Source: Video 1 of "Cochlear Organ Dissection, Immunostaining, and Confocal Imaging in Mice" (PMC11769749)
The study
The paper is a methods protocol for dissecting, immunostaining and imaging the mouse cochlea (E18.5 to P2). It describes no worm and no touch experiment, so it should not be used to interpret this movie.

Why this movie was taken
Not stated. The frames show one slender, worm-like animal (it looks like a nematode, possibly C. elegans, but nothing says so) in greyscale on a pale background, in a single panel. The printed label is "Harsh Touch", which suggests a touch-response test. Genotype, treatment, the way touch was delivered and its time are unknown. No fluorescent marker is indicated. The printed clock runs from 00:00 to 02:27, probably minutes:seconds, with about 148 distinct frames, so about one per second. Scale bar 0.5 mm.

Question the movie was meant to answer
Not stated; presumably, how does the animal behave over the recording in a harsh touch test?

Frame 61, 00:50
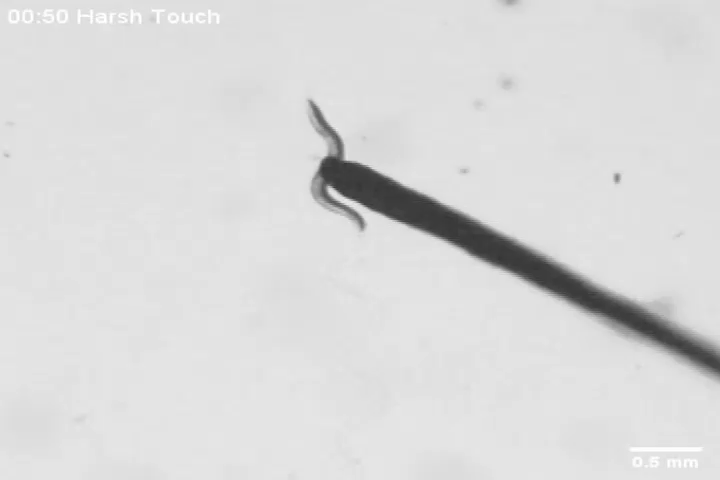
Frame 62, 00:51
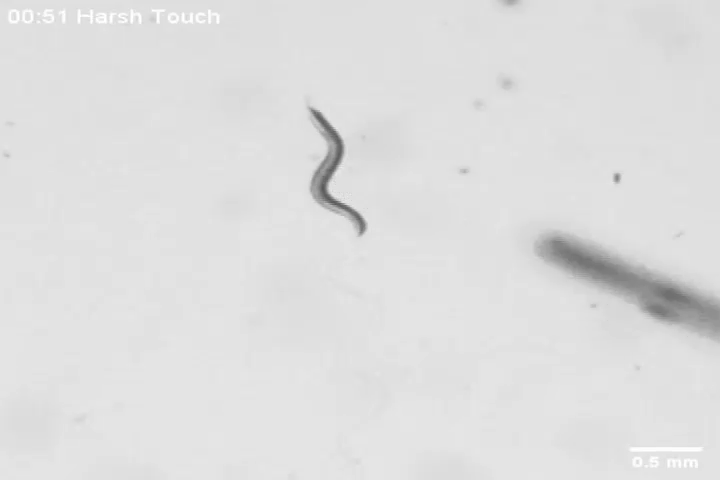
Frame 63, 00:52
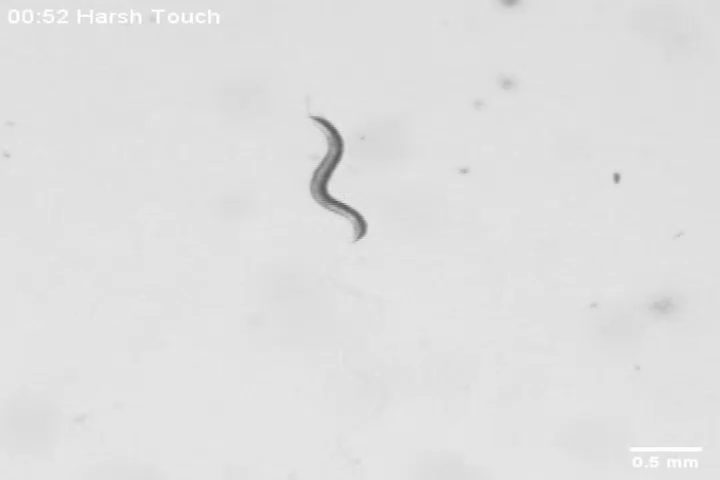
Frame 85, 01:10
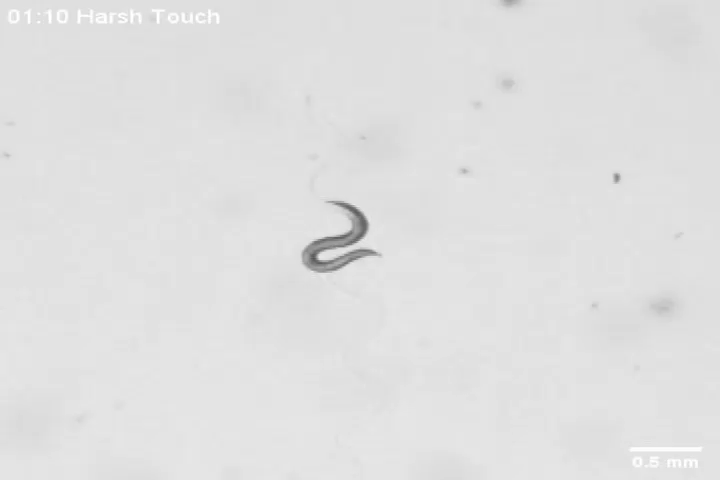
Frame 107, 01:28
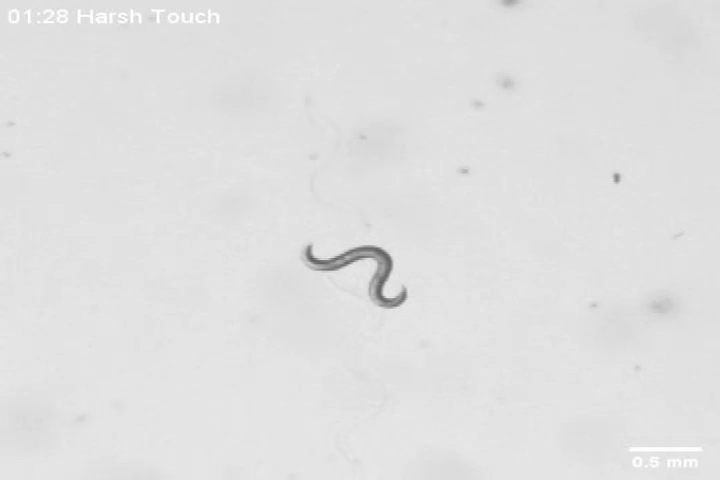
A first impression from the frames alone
Bends made while backing are deeper on one body side, so the tail appears to steer the escape. Seen: four successive tail-started bends alternate between moderate and very deep. The second (01:02-01:10) is a hairpin of about 180 degrees and the fourth (01:28-01:40) closes into a loop. Both curve to the same body side, while the first and third curve the other way through roughly 120-135 degrees by eye. Bends before touch look near-symmetric and the path stays straight; once travel switches back, newly made bends look balanced again. The net rotation contributes to the new heading without a classic head-led omega turn. Established: C. elegans crawls on its side, so this is a dorsal-ventral bias, and omega turns there are usually ventral. Inference: unequal posterior dorsal and ventral A-type motor drive, or one-sided sensory drive from the touch, could let the tail reorient the escape.

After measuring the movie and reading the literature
Touched worm backs up with one-sided deep bends
In one worm poked hard at mid-body, the two deepest of the four bends made while backing lay on the same side, and the lopsided backing turned its path by roughly 70-90 degrees before it crawled forward again.

What cannot be tested comes first: there is one worm, one touch and four backing bends, no control movie, and no way to tell its ventral side. The film is attached to a mouse cochlea protocol whose text and figures do not describe it; only the published video still shows the same worm.

The animal crawls head first, is pressed across mid to posterior body, then backs away. I traced its midline, fitting a body model where it touches itself, and followed signed bending. The wave runs head to tail before touch, tail to head until about frame 120, then head to tail again, so the bends in question are made by the tail.

Before touch, five distinct bends measure about 81-113 degrees with no side bias. The four tail-made bends measure 150, 200, 145 and 233, and both deep ones lie on the same side. Smoothing and tracing method do not change this, and hairpin and loop are visible by eye. Each bend keeps its depth as it moves headward, as if the body follows a path chosen by the tail. Backing turns the body axis by about 90 degrees and the centroid path by about 70, out of a net turn near 118.

Several measurements limit the first reading. The shallower side deepened too. Later bends lean mildly to the other side. The switch to forward travel includes a head-led deepening of one bend to about 218 degrees, opposite the hairpins. And because bends alternate, the two deepest of four share a side one time in three by chance. The depth is well outside this worm's forward range; the constant side is weak evidence.

The simplest account is an escape reversal with larger bends plus a one-sided offset. Such a shift in the bending mode during reversals, correlated with turning, is in print for 91 heat-evoked escapes and was tentatively linked there to tyramine, which favours ventral bending in omega turns. What remains new here is only the size and form in one animal, and the opposite side of the head-led bend. If that bend is ventral, as is usual, the hairpins would be dorsal, which a simple ventral bias does not predict; I could not settle it.

So the asymmetry is real in this animal and curved its backward path. Tail steering as a controlled act, unequal motor drive and one-sided touch input are untested, and injury and chance remain open. Many worms with ventral marked would decide it.

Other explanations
1. Chance in side, in a worm making generally deeper bends (0.3). For: four bends only, 1 in 3 by ordering; both sides deepened. Against: gap of 50-90 deg between sides, against a forward range of about 81-113.
2. Injury or local muscle damage from the press (about 0.45-0.65 body length by eye) (0.1). For: timing. Against: bends arise behind the pressed zone, keep their angle across it, forward crawling recovers.
3. Tyramine/D-type ventral bias (PMC3614513), the mechanism inside the best explanation (0.3). For: known escape bias. Against: ventral side unidentified; the head-led bend, usually ventral in omega turns, is opposite the hairpins.
4. Abnormal genotype or PVD-injured animal (0.15). For: genotype unknown; similar assay in an injury study (PMC7615967). Against: symmetric forward bends before touch.
5. Tracing, projection or lighting artefact (0.02). Against: hairpin and loop plainly visible; two tracings agree in sign and order.
The rivals overlap, so these do not sum to 1.

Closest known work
Nearest: PMC5030097 (passages opened): 91 heat-evoked escapes; one-sided shift of the bending mode and reorientation during the reversal, correlated, mean 0.13 pi. Same: lopsided backing helps set the new heading. Left as new: harsh touch, hairpin/loop depth of tail-made bends, about 70-90 deg of turn, and opposite side for the head-led bend, in one worm.
PMC3614513 (opened): tyramine, SER-2 and D-type neurons, head-led ventral omega turns after reversals of more than 3 bends. Same: escape asymmetry. Differs: head-led, forward phase.
PMC6062986 (opened): tyramine lowers head RME activity in backing and omega turns. Differs: head neurons.
PMC6173582 (opened): AS neuron activation gives dorsal bias. Differs: optogenetic.
PMC7986531 (opened): harsh touch and backing without GABA. Differs: shrinking and speed.
PMC3703451 (opened): mid-body heat gives backing, forward or pause. Differs: no bend symmetry in the passages read.
PMC7615967 (opened): similar assay; speed ratio and percent responding, forward-trail posture; no bend symmetry in backing in the passages read.

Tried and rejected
Finding ventral by the vulva: straightened averages show a faint bump and dark spot at about 0.49 body length on the + side after backing only (0.68 px, spread 0.17), not clear before or during backing; too weak. If real, hairpins would be dorsal. Fixed dark band as a side marker: follows the light. Small dark bump beside the body in frames 132-150: my test for a mark fixed to the agar was confounded by the body, and no dark mark remained there after frame 156; its nature is unknown and it is not used. Plain skeletons in the loop short-cut the contact and were replaced by fits; the last 10% of tail in frames 115-123 is unreliable. Clock as true seconds: unverified, so no speeds claimed. 'Most of the turn is made in backing' softened to 60-75% after the centroid-path test gave about 70 rather than 90 deg.

